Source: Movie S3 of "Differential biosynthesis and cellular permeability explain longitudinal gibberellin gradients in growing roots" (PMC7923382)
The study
The authors image a genetically encoded, nuclear-localised FRET biosensor for GA, nlsGPS1, in living Arabidopsis thaliana roots, and combine this with mutants, chemical treatments and a mathematical model to ask what sets GA levels along the root.

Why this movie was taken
It is the control without added GA for movies in which GA4 was given at standard or low pH. A seedling root grows in a RootChip microfluidic device perfused with liquid medium: 20 min mock at pH 5.7, 60 min mock at pH 4.5, then 20 min mock. Solutions take about 10 min to reach the root chamber. Each object is a segmented nucleus in a 3D confocal view (2 µm z-steps), coloured by emission ratio (DxAm/DxDm), which reports GA; no colour key is printed, but presumably blue is low and red high. One panel, one image every 5 min, 20 frames, no printed clock or scale bar.

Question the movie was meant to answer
What, if anything, happens to the sensor ratio in the root when external pH is changed without adding GA?

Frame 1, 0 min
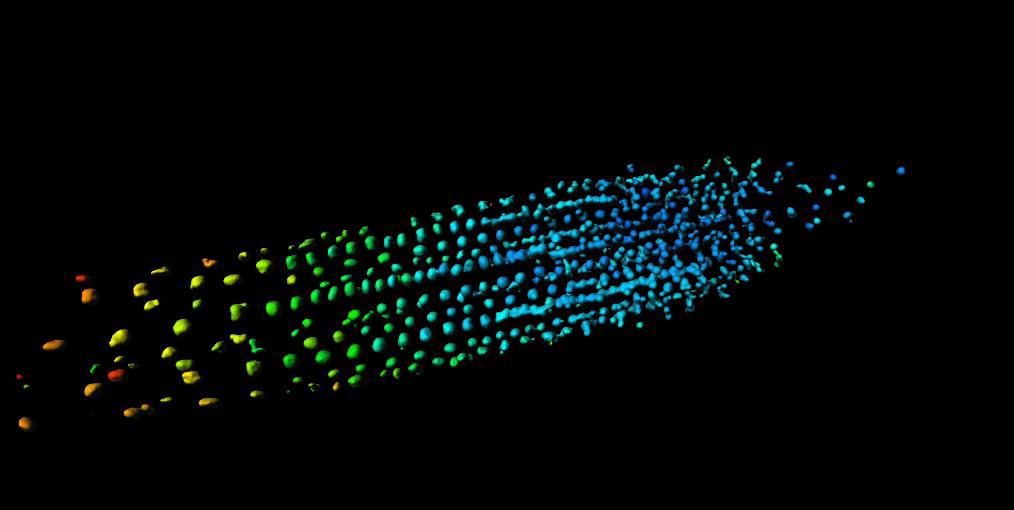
This is a living Arabidopsis root tip, seen only through its nuclei, which carry the GA sensor nlsGPS1. In this sensor, GA binding brings a GID1 receptor and a DELLA fragment together, raising FRET between two attached fluorescent proteins. In the plant's own cells, the same interaction leads to DELLA destruction and releases growth. GA in each cell depends on synthesis, breakdown, transport and passive entry. Because GA is a weak acid, more of it is protonated and membrane-permeable in an acidic wall, then trapped as an anion in the neutral cytosol. With no GA supplied, the pH 4.5 step will test whether acid alone shifts endogenous GA or disturbs the sensor.

At the start, in pH 5.7 medium, the root already holds a longitudinal gradient. Small, crowded nuclei in the division zone have low ratios, and the ratio climbs shootward as nuclei become larger and more widely spaced along their files, where cells are elongating. Assuming the usual ratio scale, GA is lowest where cells divide and highest where they expand, matching earlier work. The sparse nuclei beyond the tip are probably root cap cells, mostly low; a few somewhat higher peripheral nuclei may reflect weak signal.

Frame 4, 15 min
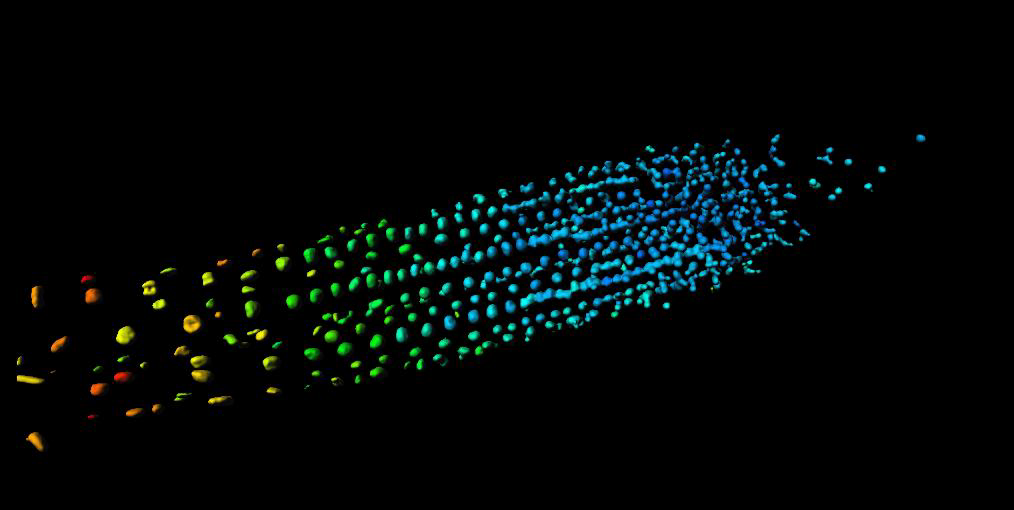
The root grows steadily under mock medium at pH 5.7, and its GA sensor gradient stays in place relative to the tip. Nuclei at the shootward end barely move. Displacement builds up through the intermediate- and high-ratio region, and the division-zone nuclei are carried tipward together. Most axial expansion is therefore shootward of the meristem, as expected when turgor stretches loosened walls in elongating cells and pushes the tip ahead. The tip also swings slightly sideways, through bending or drift.

Low-ratio dividing cells and higher-ratio elongating cells keep their pattern. One enlarging nucleus on the shootward slope rises in ratio, possibly because its cell accumulates GA as it elongates, but its neighbours fluctuate too. The higher peripheral cap-region signals do not persist, supporting weak signal over stable local GA. Acid has not yet been introduced, so this is the baseline variability against which its effect must be judged.

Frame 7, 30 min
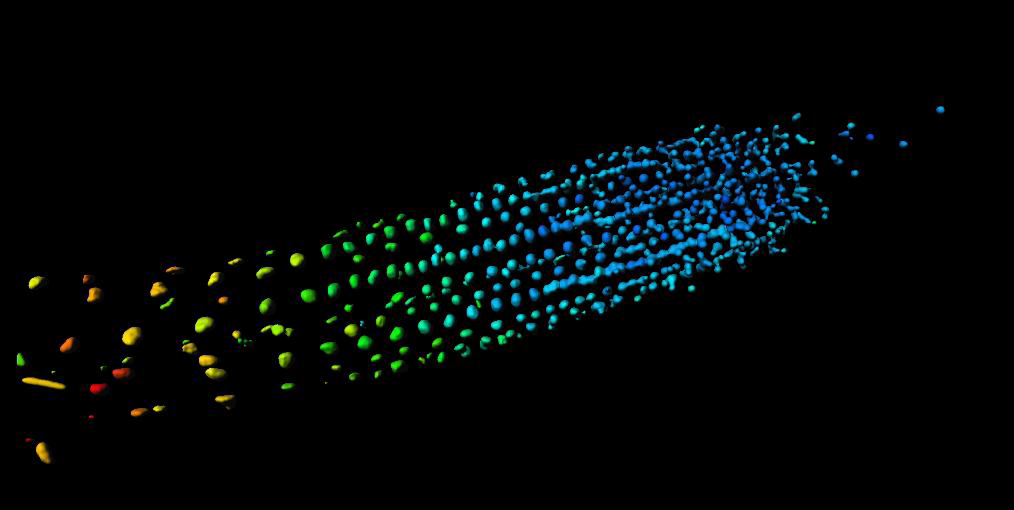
The root keeps growing at a steady pace and holds its GA gradient as the medium is switched. Allowing for the roughly 10 min delay, acid should only now be reaching the root, so this interval is essentially still baseline. Displacement again rises from almost nothing at the shootward end to its full value at the meristem, so elongating cells still drive the advance; the tip also keeps swinging slightly sideways.

Division-zone and early-elongating nuclei drift slowly to lower ratios throughout the interval. The drift is small beside nucleus-to-nucleus flicker, but it is shared by most dividing cells and precedes the expected arrival of acid, so bleaching, ageing of the preparation or a slow GA decline could explain it and acid could not. Among more mature elongating cells some nuclei rise while neighbours fall, arguving against a shared GA change there and weakening my earlier suggestion of GA accumulation in a single cell. One long, spindle-shaped nucleus at the shootward end extends tipward while its neighbours stay put, perhaps nuclear movement inside a long cell, or simply more complete segmentation.

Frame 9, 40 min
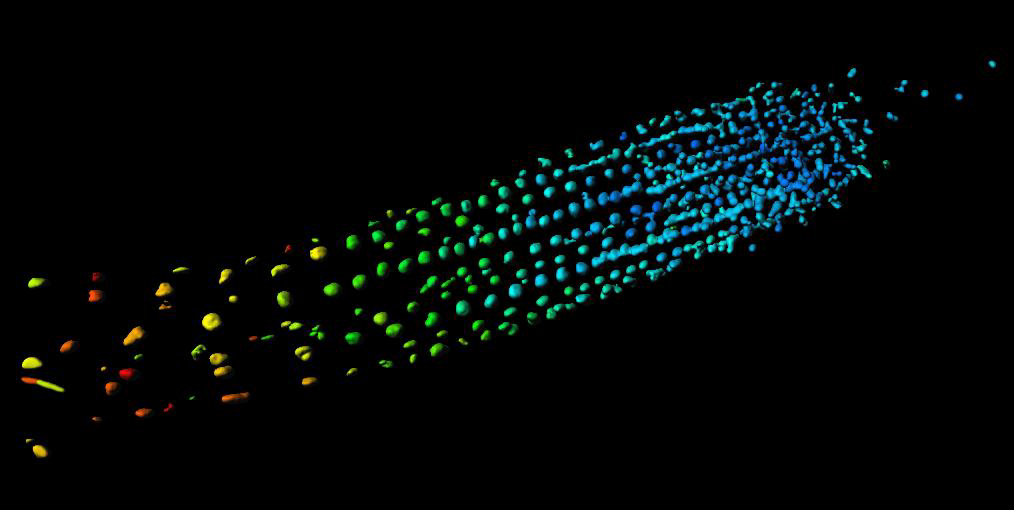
The root breaks into a burst of elongation just when acid should be acting on its walls. Extension between mature and meristem nuclei roughly doubles over baseline from 30 to 35 min, then reaches about seven times baseline from 35 to 40 min. Mature cells hardly move, while tissue in the intermediate- and high-ratio region lengthens by around 10% in 5 min, and even the shootward part of the division zone stretches by a few percent. Stretching this fast fits acid growth, in which low wall pH activates expansins and walls yield to turgor. Two companion roots given GA4 at pH 4.5 also sped up as acid arrived, and one of them did not with GA4 at pH 5.7, so acid is the likely trigger. The tip also swings sideways, but the nuclei separate along the axis, so this is real elongation.

The GA gradient persists, but from 35 to 40 min about 80% of tracked nuclei rise slightly in ratio, in dividing, elongating and mature cells alike, reversing the earlier downward drift. The step is only about 3% of the displayed range. Its breadth and timing make random flicker unlikely; an acid effect on the sensor through cell pH, slight retention of the root's own GA, or changed sampling in the fast-moving root could each produce it.

The spindle-shaped nucleus is missing at 35 min and returns as two abutting pieces with different ratios, favouring a segmentation artefact over nuclear movement.

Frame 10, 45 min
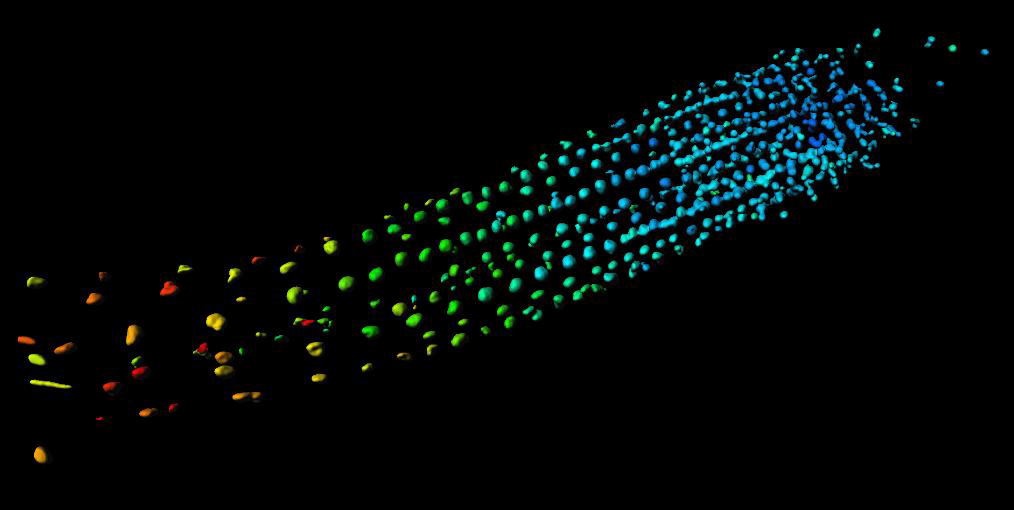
The root keeps elongating at about six times its pre-acid rate, so the burst seen at 40 min was not a single jump, though it is already slowing. Mature nuclei hardly shift, gaps between nuclei widen by roughly 7 to 8% through the high- and intermediate-ratio region, and the meristem is carried forward. Acid growth, with walls yielding to turgor, remains the best explanation.

The root also starts to bend clearly. The meristem turns about 2 to 3° more than the mature tissue in these 5 min, against less than 1° per interval at baseline, and nuclei on the convex flank separate slightly more than those opposite. Uneven elongation therefore accompanies the burst, and simple drift of the whole root would not produce it.

The small, shared rise in ratio persists for a second frame and edges a little higher in most zones, including the outer files of the division zone. The lowest values cluster near the tip, probably around the stem-cell niche. Slight GA retention or a pH effect on the sensor remains possible, and the GA gradient itself is intact. Individual mature nuclei still scatter, some rising while others fall.

The abutting spindle now appears as a single piece with one ratio, again favouring a segmentation artefact.

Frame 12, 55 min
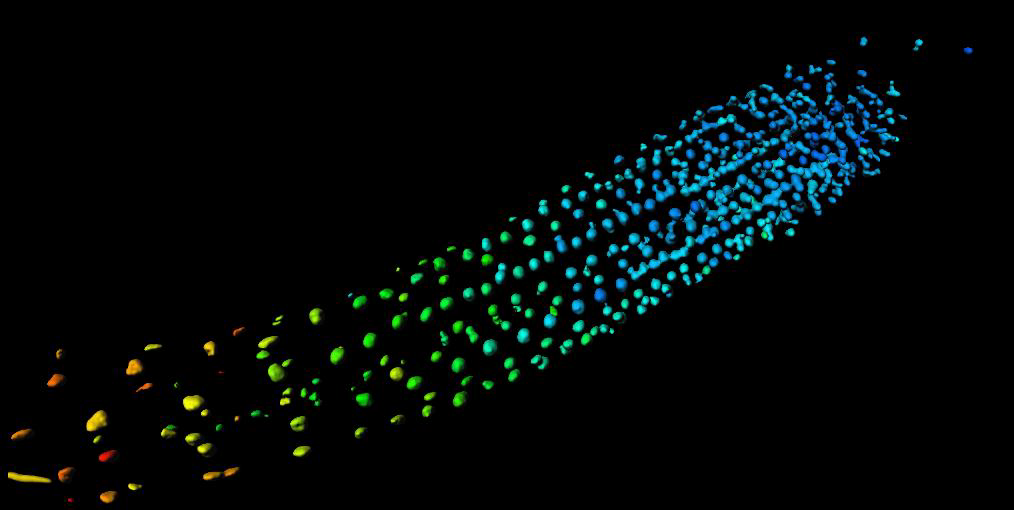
The root keeps elongating about 20 to 25 min into the expected acid exposure, but the burst is fading, from about six times the pre-acid rate to between three and five times. Acid-induced stretching may relax as the loosest walls yield or the cells adjust their wall pH and turgor, none of which is measured here. The whole field, mature nuclei included, jumps between 50 and 55 min, probably because the specimen was re-centred, so growth must be judged between nuclei. Gaps widen most where ratios are high and intermediate, and the extension fades toward the tip.

Bending continues. In each 5 min the division zone turns about 2° more than the mature tissue, and convex-flank nuclei separate more than those opposite, so uneven elongation fits better than whole-root pivoting.

The gradient persists, and the slight shared rise noted at 40 to 45 min has fallen back by about half. Most nuclei take part in the fall, although a few at the shootward end rise. The rise therefore looks transient, which weakens the idea of lasting GA retention, although the slow downward drift seen before acid would also erase a small lasting step.

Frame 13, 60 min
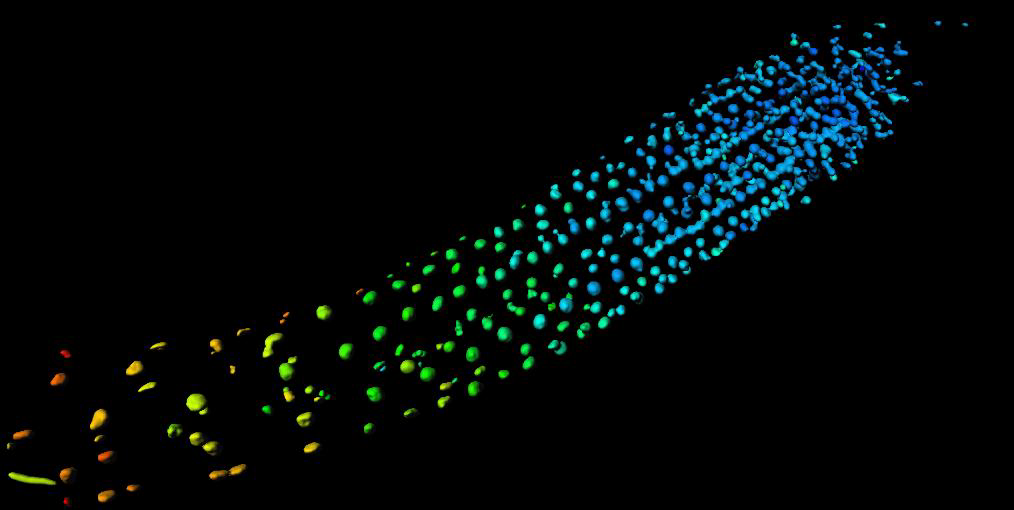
The root keeps elongating about half an hour into the expected acid exposure, at roughly three times its pre-acid rate, and its GA sensor gradient travels with it. Mature nuclei stay almost fixed, displacement builds up through the high- and intermediate-ratio region, and division-zone nuclei share nearly the same forward travel. Elongating cells therefore still supply the growth, though acid loosening of their walls remains an inference.

Bending continues and is easiest to see here because the mature tissue is still. Rotation increases steadily from the mature end to the meristem, by more than 3° in these 5 min, and nuclei on the convex flank advance slightly further than those opposite. Uneven elongation spread along the growth zone explains this better than drift.

Dividing cells stay low, and most of them, including the few raised nuclei on one flank, ease back further toward their pre-acid values, further weakening acid-driven retention of endogenous GA. Mature nuclei again change in both directions: the long spindle falls while some neighbours rise, so measurement variation remains likelier than a shared response in those cells.

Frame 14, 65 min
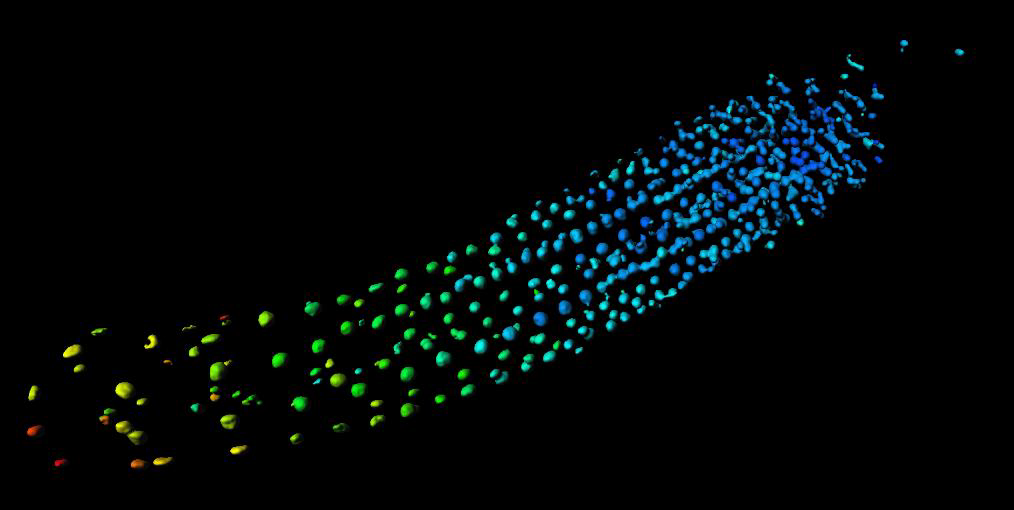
The root keeps elongating and bending about 35 minutes into the expected acid exposure, with no general rise in its GA sensor ratio. The whole field shifts and turns between frames, so growth must be read from gaps between nuclei. These widen by a few percent, still well above the pre-acid pace, though the change of view makes the zone-by-zone pattern uncertain here.

All nuclei turn together through reframing or pivoting, but not equally: the mature tissue turns by about 7° and the tip by about 4°, with a smooth change between them. The 3° difference matches the bending of the preceding interval, so the uneven elongation favoured at 60 min continues beneath the apparent straightening.

Many nuclei in all zones fall slightly, including several late-elongation nuclei that drop from high to intermediate-high ratios, while others rise; the loss of the most shootward nuclei from view exaggerates the drop. Division-zone cells are back near their pre-acid ratios, against acid-driven GA retention. At the start of elongation, one file of larger nuclei keeps lower ratios than its neighbours, perhaps reflecting cell-type differences in GA or sensor readout.

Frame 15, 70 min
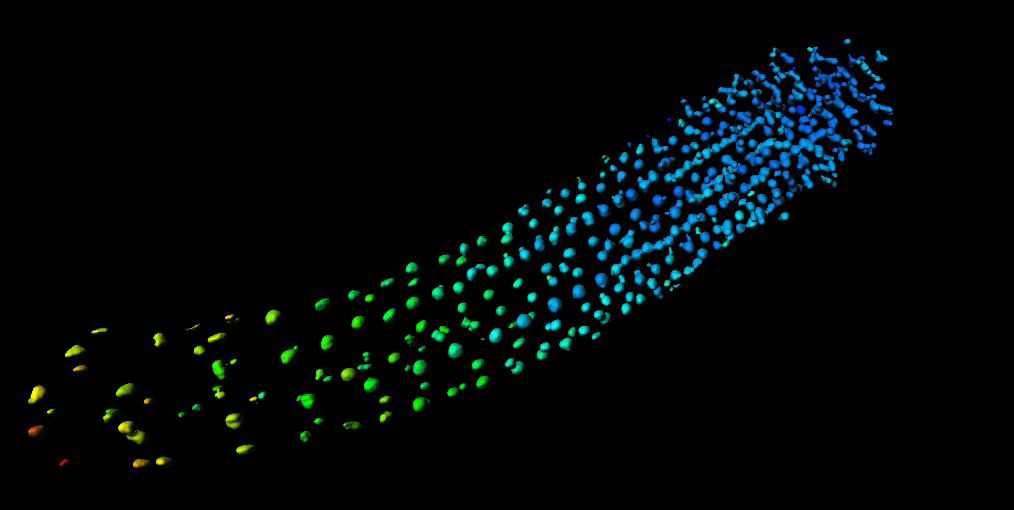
The root tip is elongating and bending about 40 min into the expected acid exposure, at two to three times its pre-acid growth rate. Mature nuclei hardly move, so the turn is visible without the field shift that masked it at 65 min. Forward displacement builds through the high- and intermediate-ratio region, while the division zone is carried along. Sideways motion accumulates over the same stretch, and nuclei on the convex flank advance a little further than those opposite. Uneven elongation across the root, as suggested at 60 min, is supported again. An asymmetry in auxin or wall loosening could underlie it, but neither is measured here.

The GA sensor gradient moves with the tissue and shows no coordinated response to acid. Dividing cells stay low, and mature nuclei again change both ways. The file of larger, low-ratio nuclei at the start of elongation keeps its difference as it moves tipward, which favours a stable cell-type difference in GA or sensor readout over flicker.

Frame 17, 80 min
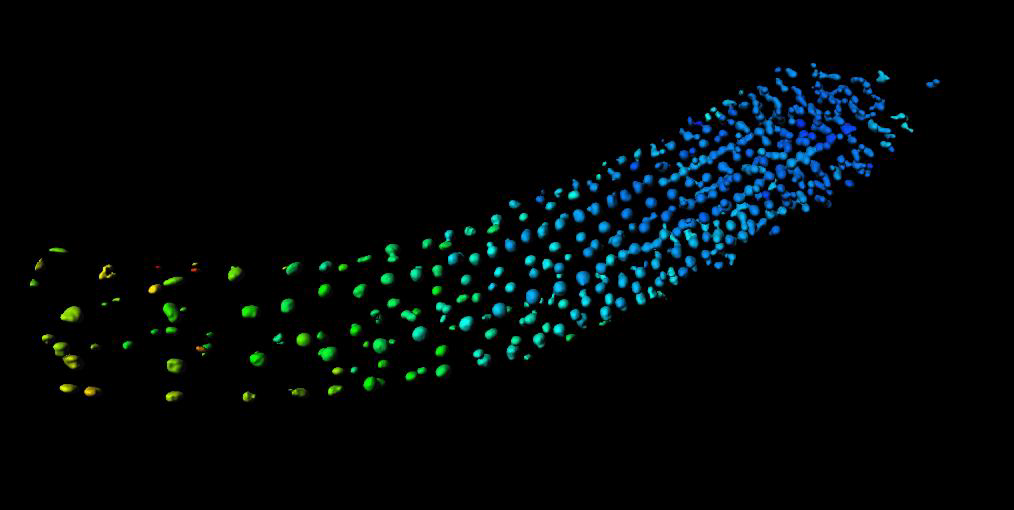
The root tip keeps elongating and bending about 50 min into the expected acid exposure, still without a sustained GA sensor response. Mature nuclei first stay nearly still while the tip advances and curves. The whole field then shifts and turns, probably by re-centring or pivoting, so the later apparent straightening is not growth. Mature spacing hardly changes, whereas gaps widen by several percent between late elongation and the start of the elongation zone. The meristem also turns further relative to the mature axis, strengthening the case for uneven elongation.

Some mature nuclei rise in ratio by 75 min, then many fall by 80 min, as do some elongating ones. Deep division-zone nuclei also look slightly lower, especially near the tip. This argues against acid-driven GA retention, but the drop coincides with repositioning, so changed optical sampling is as likely as lower GA or a pH effect. The larger low-ratio file again keeps its difference. Standard-pH medium should not reach the root until about 90 min.

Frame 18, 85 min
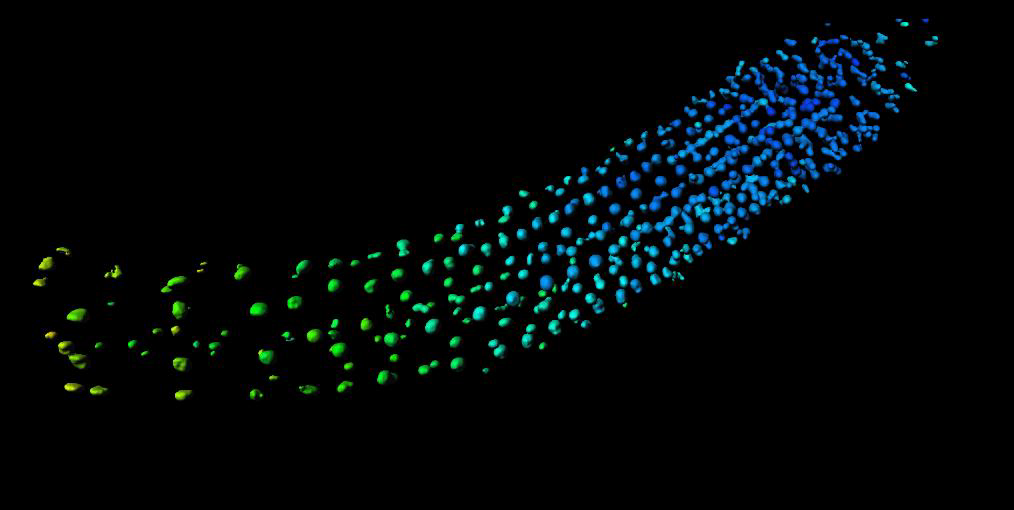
The root tip keeps elongating and now curves strongly, about 55 min into the expected acid exposure. The whole field shifts slightly forward, but nuclei also separate along the mature-to-early-elongation axis by roughly 1 to 2%, so growth continues. Mature tissue turns only slightly, whereas the division zone swings much further sideways. Within the elongation zone, nuclei on the convex flank advance a few pixels more than those opposite, again favouring uneven elongation over simple pivoting. Acid bathes both flanks, so an internal asymmetry, perhaps in auxin or wall yielding, is a more likely cause than medium pH alone.

The GA gradient remains, with no rise under acid. Several mature and elongating nuclei fall slightly, and the isolated very high ratios vanish; because those came from tiny fragments, they were probably weak-signal artefacts. Division-zone nuclei remain low, and the lowest values persist near the tip. The general downward drift is small, and GA decline, optical sampling and sensor drift cannot be separated. The larger low-ratio file keeps its identity.

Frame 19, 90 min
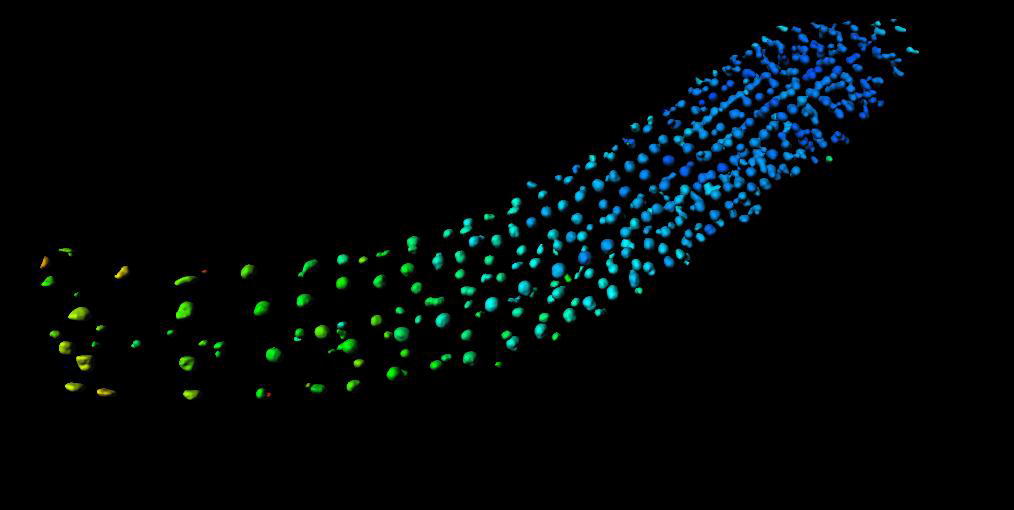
The root tip keeps elongating and bending through what should be the last of its acid exposure, with no general change in the GA sensor ratio. Mature nuclei barely advance and keep their orientation, whereas forward displacement increases through the elongation zone and the division zone turns a few degrees further. Convex-flank nuclei at the start of elongation again advance more than those opposite, so differential elongation, rather than pivoting, explains most of this turn.

The GA gradient persists and dividing cells stay low. The slight downward drift noted at 85 min does not continue: some elongating nuclei rise a little, and mature nuclei move both ways. Very high ratios reappear only in tiny fragments, supporting weak-signal artefacts. Two nuclei of the larger low-ratio file rise toward their neighbours, so that difference looks less fixed than I suggested. Nearly an hour of acid has therefore produced no sustained ratio rise without added GA; standard-pH medium is only now due.

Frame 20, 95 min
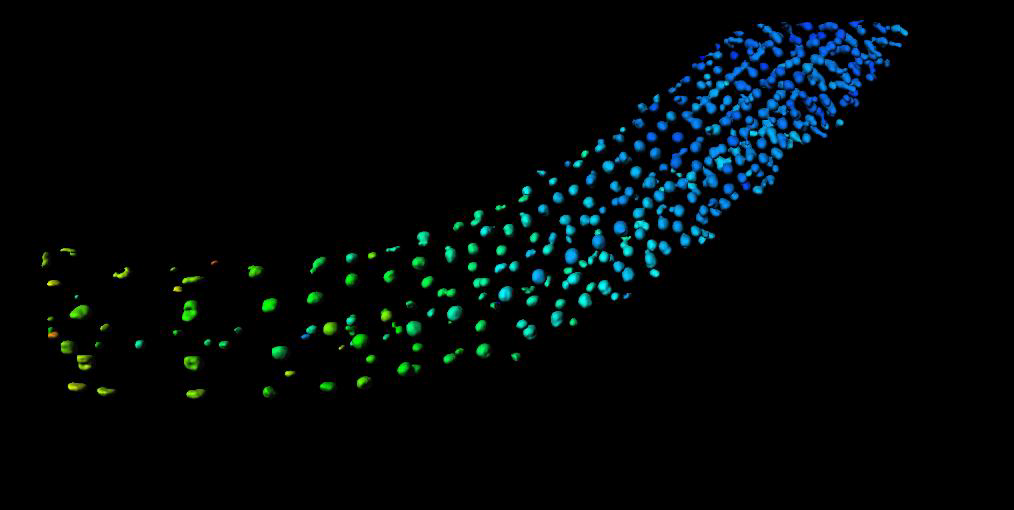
The root tip keeps elongating and bending as standard-pH medium should be returning, with no abrupt GA sensor response. Nuclei in the most mature tissue barely move, but axial displacement increases steadily through the elongation zone, and extension is about one and a half times that of the preceding interval. The division zone is carried forward and swings sideways until its most distal nuclei pass out of view. Convex-flank nuclei at the start of elongation again advance more than those opposite, supporting differential growth. Growth does not slow at once, but about five minutes of expected washout is too short to show whether it depended on acid, and one faster interval may be ordinary variation.

The GA gradient persists. Several mature nuclei fall slightly, others hold, and scattered higher values in the division zone lie mostly in irregular fragments. Two nuclei of the larger low-ratio file drop again, so the rise that made me doubt its stability at 90 min was probably flicker. Across this root, low external pH without added GA produces only a small, brief ratio rise and none that lasts, so acid alone would not readily explain a large, lasting increase when GA4 is supplied.

